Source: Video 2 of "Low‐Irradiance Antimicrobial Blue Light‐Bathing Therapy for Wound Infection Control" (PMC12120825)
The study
The authors expose bacteria, and infected skin wounds in rats, to continuous low-irradiance blue light (about 410 nm) for long periods, and test its effects on the bacteria and its safety for skin.

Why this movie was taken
It is part of the culture experiments on how the light acts. The cells are methicillin-resistant Staphylococcus aureus (MRSA, strain USA300) in diluted brain heart infusion medium in a 96-well plate at 37 °C. All three panels contain 16 mM DMTU, a scavenger of reactive oxygen species; there is no panel without DMTU. Left to right, the continuous light is 0 (unlit control), 2.8 and 7.0 mW/cm2. The images are greyscale, taken on a laser-scanning confocal microscope with a 20× objective; no fluorescent marker is described. The printed clock runs from 0.0 to 4.5 h in 10 frames, some of which may be near-duplicates. Scale bar 20 µm.

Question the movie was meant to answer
With the scavenger present, how do the bacteria behave over time at each light level, and do the three panels differ?

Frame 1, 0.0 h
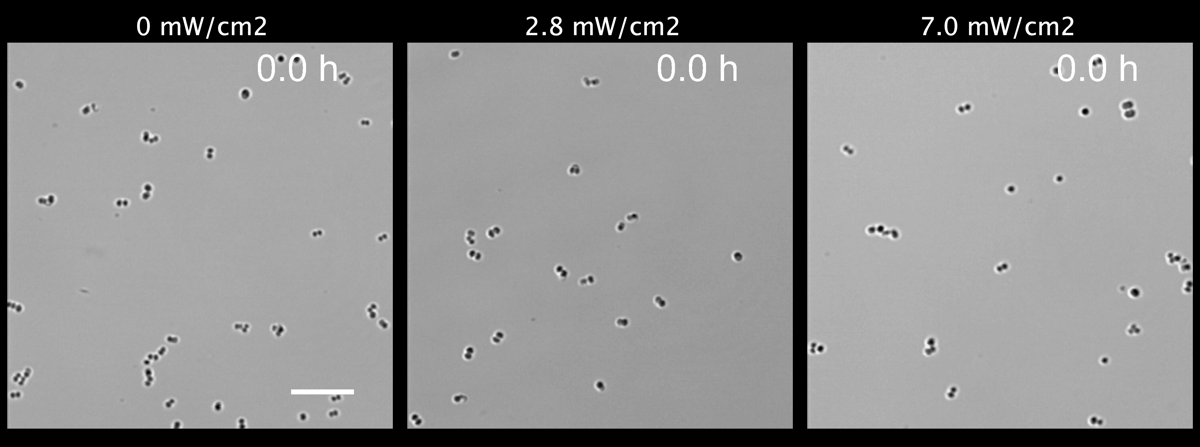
The bacteria are *S. aureus* USA300, non-motile cocci that grow by building a septum across the middle and splitting into two hemispheres that round up. Successive division planes are turned relative to one another and daughters often stay attached, so an unhindered founder should become a compact cluster.

In other work, light near 410 nm is absorbed by the bacterium's own porphyrins, mainly coproporphyrin, which pass the energy to oxygen and generate reactive oxygen species that damage membranes, proteins and DNA. Catalase, superoxide dismutase and the carotenoid staphyloxanthin counter this. DMTU adds an outside defence, removing chiefly hydroxyl radicals and hydrogen peroxide, and is a poorer match for singlet oxygen. If scavengeable species are what stop growth, the lit cells should multiply much like the unlit ones; without a DMTU-free panel, though, similar growth alone could not prove rescue.

At the start, all three populations are sparse founders: single cocci, many pairs and a few short chains or small groups. The paired cells, some with a clear cleft between them, are probably recent or unfinished divisions. The cells look dark and compact at every light level, with no obvious damage, although this transmitted-light contrast cannot establish viability. The unlit field begins with more cells, so growth must be judged against each panel's own start.

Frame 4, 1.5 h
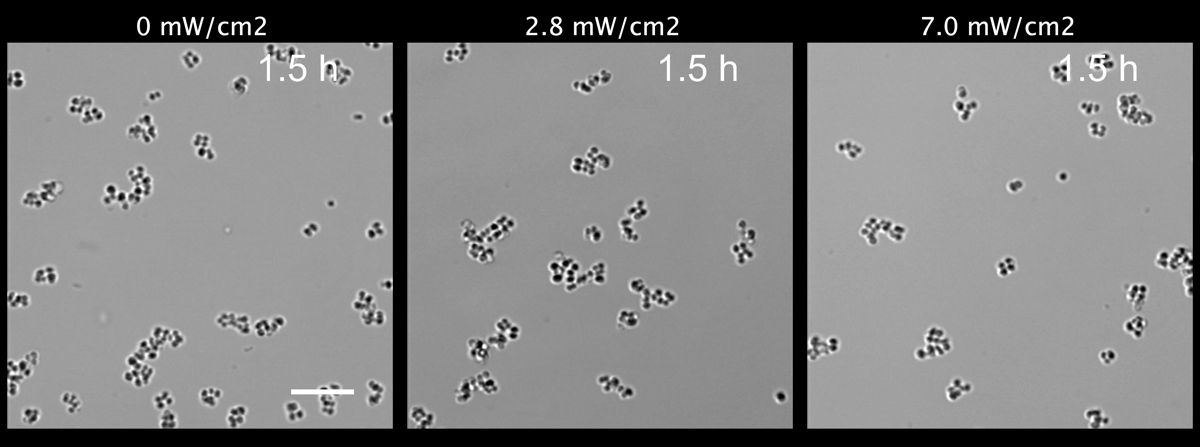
Staphylococci at all three light levels have left lag and are growing and dividing, with many founders completing one to two rounds in 1.5 h. Pairs have become groups of roughly four to eight cocci in the unlit and 2.8 mW/cm2 fields. At 7.0 mW/cm2 many reach about four to six, and the large, already septating pair has produced more than ten. The four-cell packets fit successive division planes turned relative to one another, with daughters still joined by wall. Some larger groups, especially at 2.8, also formed when neighbouring families met, and a few pairs and small groups in empty spots have settled or drifted in.

Founders are uneven: at 7.0 one single coccus has become only a pair and another remains undivided, but the unlit field also has a pair that stayed a pair, so such laggards need not be light-damaged. Counted against its own start, each field has gained: nearly threefold unlit and at 7.0, nearly fourfold at 2.8. No clear dose effect on division has therefore appeared yet. Ongoing division under light fits DMTU protection, but slowly accumulating damage could still appear later.

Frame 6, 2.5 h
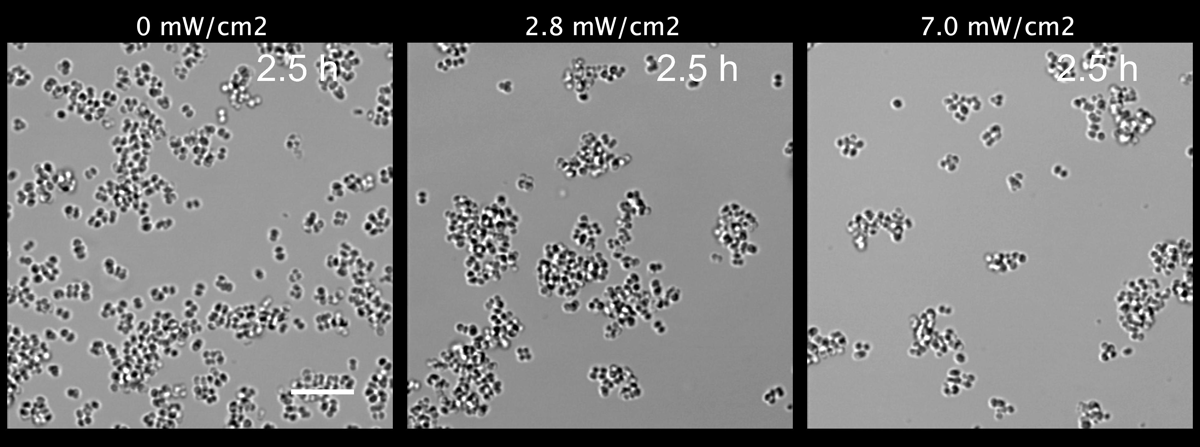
Unlit and 2.8 mW/cm2 staphylococci are now in rapid growth, while many families at 7.0 lag. In the past hour countable cells rose about 3.7-fold unlit, 2.9-fold at 2.8 and 2.3-fold at 7.0. At 2.8 the central family and the small group touching it went from roughly 20 cocci to about 50, some one and a half doublings. Bright, overlapping cells suggest that clusters are also stacking upward, so flat counts underestimate them. At 7.0 a four-cell packet has only about doubled, the last undivided coccus has become a pair and another small group has barely grown, although neighbouring families have merged into a cluster of dozens. Slower growth at 7.0 is now more convincing, but it is a slower division rate rather than arrest. Partial protection would explain it, with singlet oxygen or other damage escaping DMTU, but founder differences may contribute.

The unlit population is also looser, with many separate pairs and quartets between clusters, whereas most cells at 2.8 stay in compact families. Many unlit pairs stand where nothing lay half an hour earlier, so drift or settling from the medium supplies some of them; wall hydrolases may also separate unlit daughters more readily. No lysis is evident.

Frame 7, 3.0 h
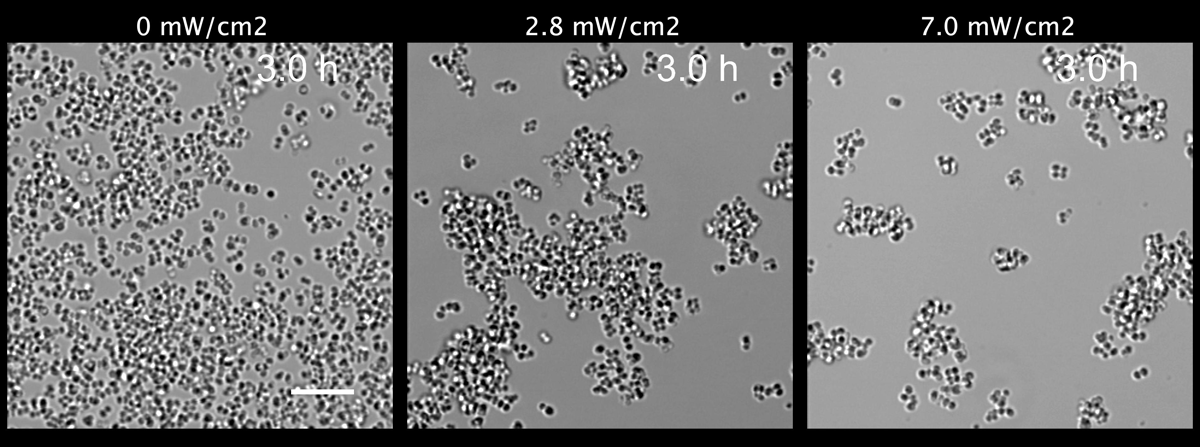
The unlit staphylococci are in full exponential growth. Their cell cover rises from about 44% to 79% in this half hour, and the separate families become a nearly continuous layer. That pace is close to the fast generation time of *S. aureus* in rich medium, but cells now occupy gaps that were empty, so detached daughters that shifted or resettled inflate it.

At 2.8 mW/cm2 growth also continues, but families expand as dense, partly stacked clumps that touch and fuse into a network, leaving open ground. At about 40% cover these cells form some 20 separate groups, whereas the unlit field at similar cover had more than 40. This supports a difference in daughter separation or cohesion, though the unlit field also had more founders and received more settling cells, and stacking prevents a fair rate comparison.

At 7.0 the population as a whole gains nearly half again, so the slow founders are not arrested: the coccus that stayed undivided for two hours has gone from pair to quartet, and a five-cell group has nearly doubled. Another family of about ten has gained only a few cells. Uneven, sublethal stress with DMTU giving partial protection would fit. A packet of about a dozen cells and some pairs in formerly empty spots probably drifted in.

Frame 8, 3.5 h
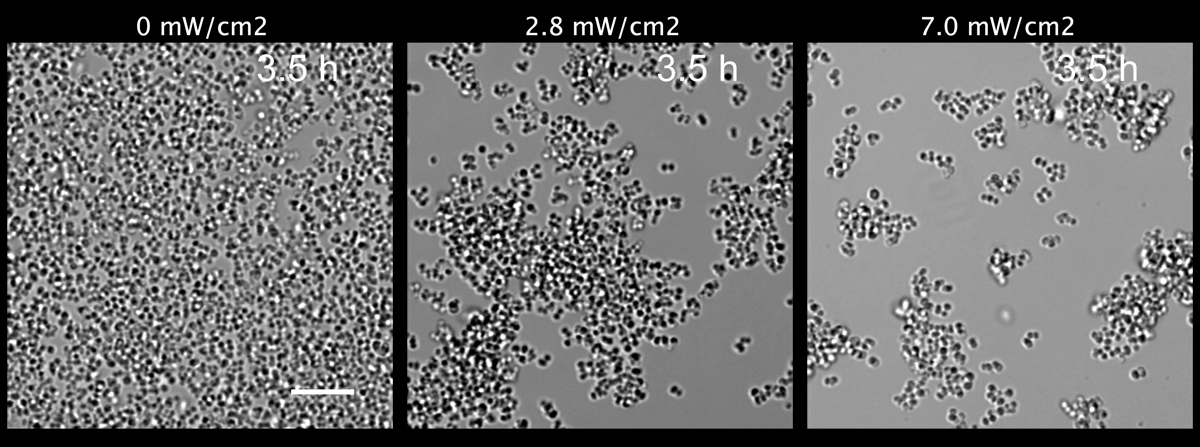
The unlit staphylococci have nearly run out of floor: the last large clearing has mostly filled within half an hour, leaving small gaps in an almost confluent layer (about 95% cover). The few pairs and quartets there could not have filled it by one or so divisions alone, so detached cells must also have moved or settled in. Many out-of-focus cells suggest growth is now stacking upward, and cover will soon stop reporting growth rate.

At 2.8 mW/cm2 the families keep dividing and have fused more fully, but their margins are looser, with more separate pairs and small groups around them. Daughters can therefore separate under this light, so any cohesion difference is only partial. Lower density alone does not explain it, because the unlit field was more broken up at equal cover, but fewer founders and less settling might.

At 7.0 the population again grows by about half, a relative gain close to that at 2.8. The large families spread and thicken, the lowest one nearly doubles in area, and several small packets gain cells, while one isolated pair stays a pair. New pairs and packets in ground that was empty have settled or drifted in, so division alone is slower than this gain suggests. Division is uneven rather than blocked, consistent with sublethal stress, and no clear lysis is visible.

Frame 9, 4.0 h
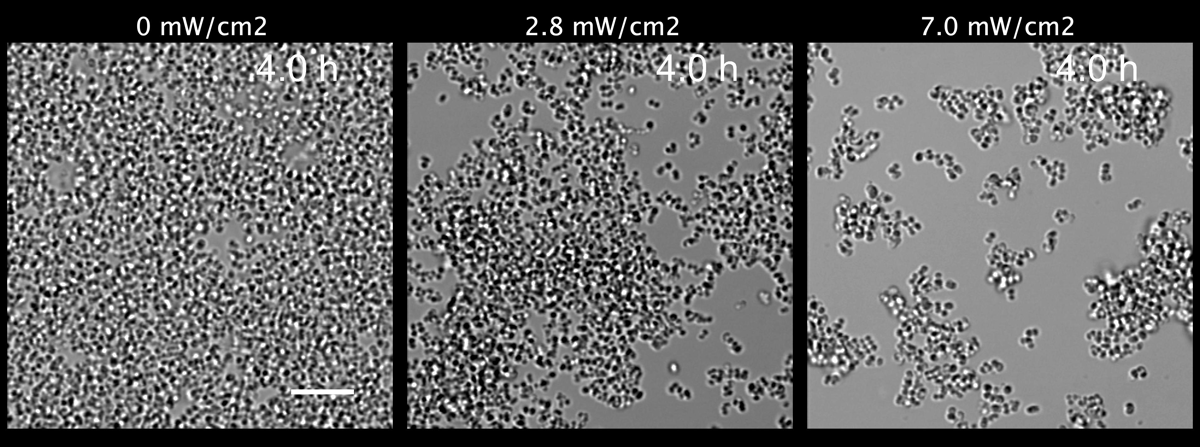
The 2.8 mW/cm2 staphylococci are still multiplying and, at about 75% cover, have reached nearly the crowding the unlit field had an hour earlier. Their compact families have spread into one broad, looser sheet that fills most of the former channels. Many cells lie in previously open ground, so daughters are separating and shifting or settling as well as dividing. Families at 2.8 are therefore not held together lastingly; the lag behind the unlit cells may partly reflect fewer founders.

The unlit layer is essentially confluent, and its small clearings have moved, so the cells are not firmly anchored; cover no longer reports their growth.

At 7.0 the net gain has fallen to about a fifth in this half hour, from about a half in the one before, although most of the floor is still open. Several families still enlarge: the isolated central packet grows to about twenty cells and the largest mass broadens and stacks, while another family mainly loosens and some isolated pairs stay pairs. By now these cells have received about 100 J/cm2, against 40 at 2.8. Accumulating damage that DMTU does not prevent could be slowing division; nutrient or oxygen limits, cells hidden by stacking and loss by drift are alternatives. The cells keep their compact outlines, which suggests growth inhibition without widespread lysis.

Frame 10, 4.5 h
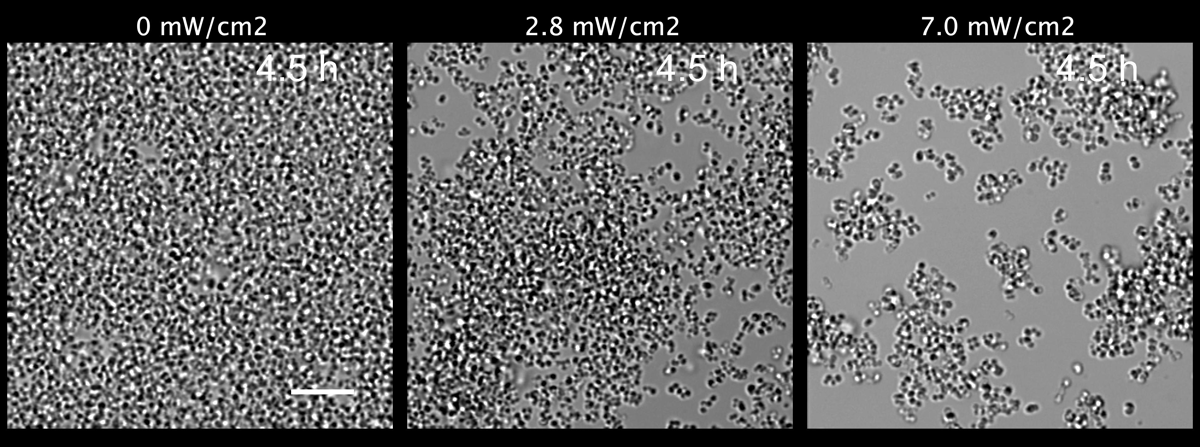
The staphylococci are still increasing at both light levels, and the dose difference persists to the end. The unlit cells have closed nearly all their remaining clearings and overlap in a crowded, probably multilayered population, so cover no longer measures their growth.

At 2.8 mW/cm2, the sheet thickens and pairs and small clusters populate much of the remaining open ground, raising cover to about 85%, faster than division of the few cells there could explain. Detached daughters have probably moved or settled in.

At 7.0, cover rises by another fifth, to about half the field. Several small families gained a few cells and larger ones spread at their edges, while some isolated pairs stayed pairs; new pairs in open ground may have drifted in. After about 113 J/cm2, growth is slow and uneven, not stopped, and there is no obvious widespread lysis. The coccus that had not divided in the first two hours now heads a family of several cells, so slow starters were delayed rather than killed.

With DMTU, then, 2.8 permits vigorous growth and 7.0 slows it without arresting it. Incomplete scavenging would fit. These three panels alone cannot show how much DMTU rescued; that needs the same doses without it.

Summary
*S. aureus* grows by septating, splitting and turning successive division planes, so founders become packets and then clusters. Blue light probably excites its porphyrins and generates reactive oxygen species, and in other work 410 nm light also inactivates its catalase [PMC9220836], which would let peroxide build up. DMTU should remove some of these species, but singlet oxygen poorly.

At 0 h, all fields held scattered cocci and pairs. By 1.5 h, all three populations were dividing, with no clear dose effect. From 1 to 3 h, countable cells doubled in roughly 34 min unlit, 43 min at 2.8 and 52 min at 7.0 mW/cm2, arrivals included. Unlit cells became a nearly continuous layer at 3.0 h and were almost confluent by 3.5 h. At 2.8, compact families (2.5 h) fused (3.0 h), then spread into a broad, looser sheet (4.0-4.5 h, about 85% cover). At 7.0, growth lagged by 2.5 h, continued unevenly, slowed after 3.5 h and covered about half the field at 4.5 h. No widespread lysis was evident, though this contrast cannot establish viability. Cells also moved or settled in, and stacking hid others, so counts and cover are only rough measures of division.

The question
Answered for these fields. With DMTU, the bacteria multiply at every light level, but the panels differ: unlit cells fill the field, 2.8 cells grow vigorously but lag by about an hour in cover, and 7.0 cells are slowed, not arrested. The 2.5, 3.0 and 4.0 h frames show this best; later, crowding hides unlit growth. The unlit field began with about twice as many cells, which explains part of its lead over 2.8. The 7.0 field began with as many as 2.8, so founder number does not explain that gap.

This movie has no DMTU-free panel, but the study's matching series without DMTU (Movie S1) supplies one. There, cover at 4.0 h had risen only about 4-fold at 2.8 and 1.4-fold at 7.0, against about 27-fold and 13-fold here, while its unlit cells reached confluence sooner than these. DMTU therefore appears to rescue growth under light substantially but incompletely, and not by simply speeding growth. One field per dose, in separate recordings, limits this. Which oxygen species matter is not shown, although catalase-deficient cells (Movie S3) nearly stall at 1.4 mW/cm2, where wild type keeps growing, which points toward peroxide.

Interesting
1. At 7.0 mW/cm2, families fare differently: a short founder chain gave about 45 cells, while a coccus undivided for two hours reached only several. Some pairs that stayed pairs had arrived later. Porphyrin content, antioxidant level or initial cell-cycle stage could differ. The unevenness is clear, its cause unknown. Lineage tracking with porphyrin autofluorescence and a catalase reporter, against unlit lineages, would test this.

2. The largest 7.0 groups keep expanding. In the DMTU-free series at 2.8, isolated founders stall at a few to about fifteen cells while dense clusters at the field edge keep spreading. Clustered cells may shade one another or share peroxide removal. Confidence is low, because founders merged, cells drifted in and edge light may be weaker. Compare single cells and preformed clusters, in wild-type and catalase-deficient strains, in a flow chamber.

3. Lit families stay more compact than unlit ones at equal cover: at about 20-25% cover, roughly 15 groups at 2.8 against 40 unlit, and the DMTU-free series shows the same at 1.4. Density alone thus does not explain it. Light may delay wall hydrolases such as Atl, whose loss makes cells cluster [PMC7679415], but unlit fields had more founders and arrivals, and 2.8 families loosen by 4.0 h. The difference is fairly clear, the mechanism speculative. Match founders, track daughters, and compare an *atl* mutant.

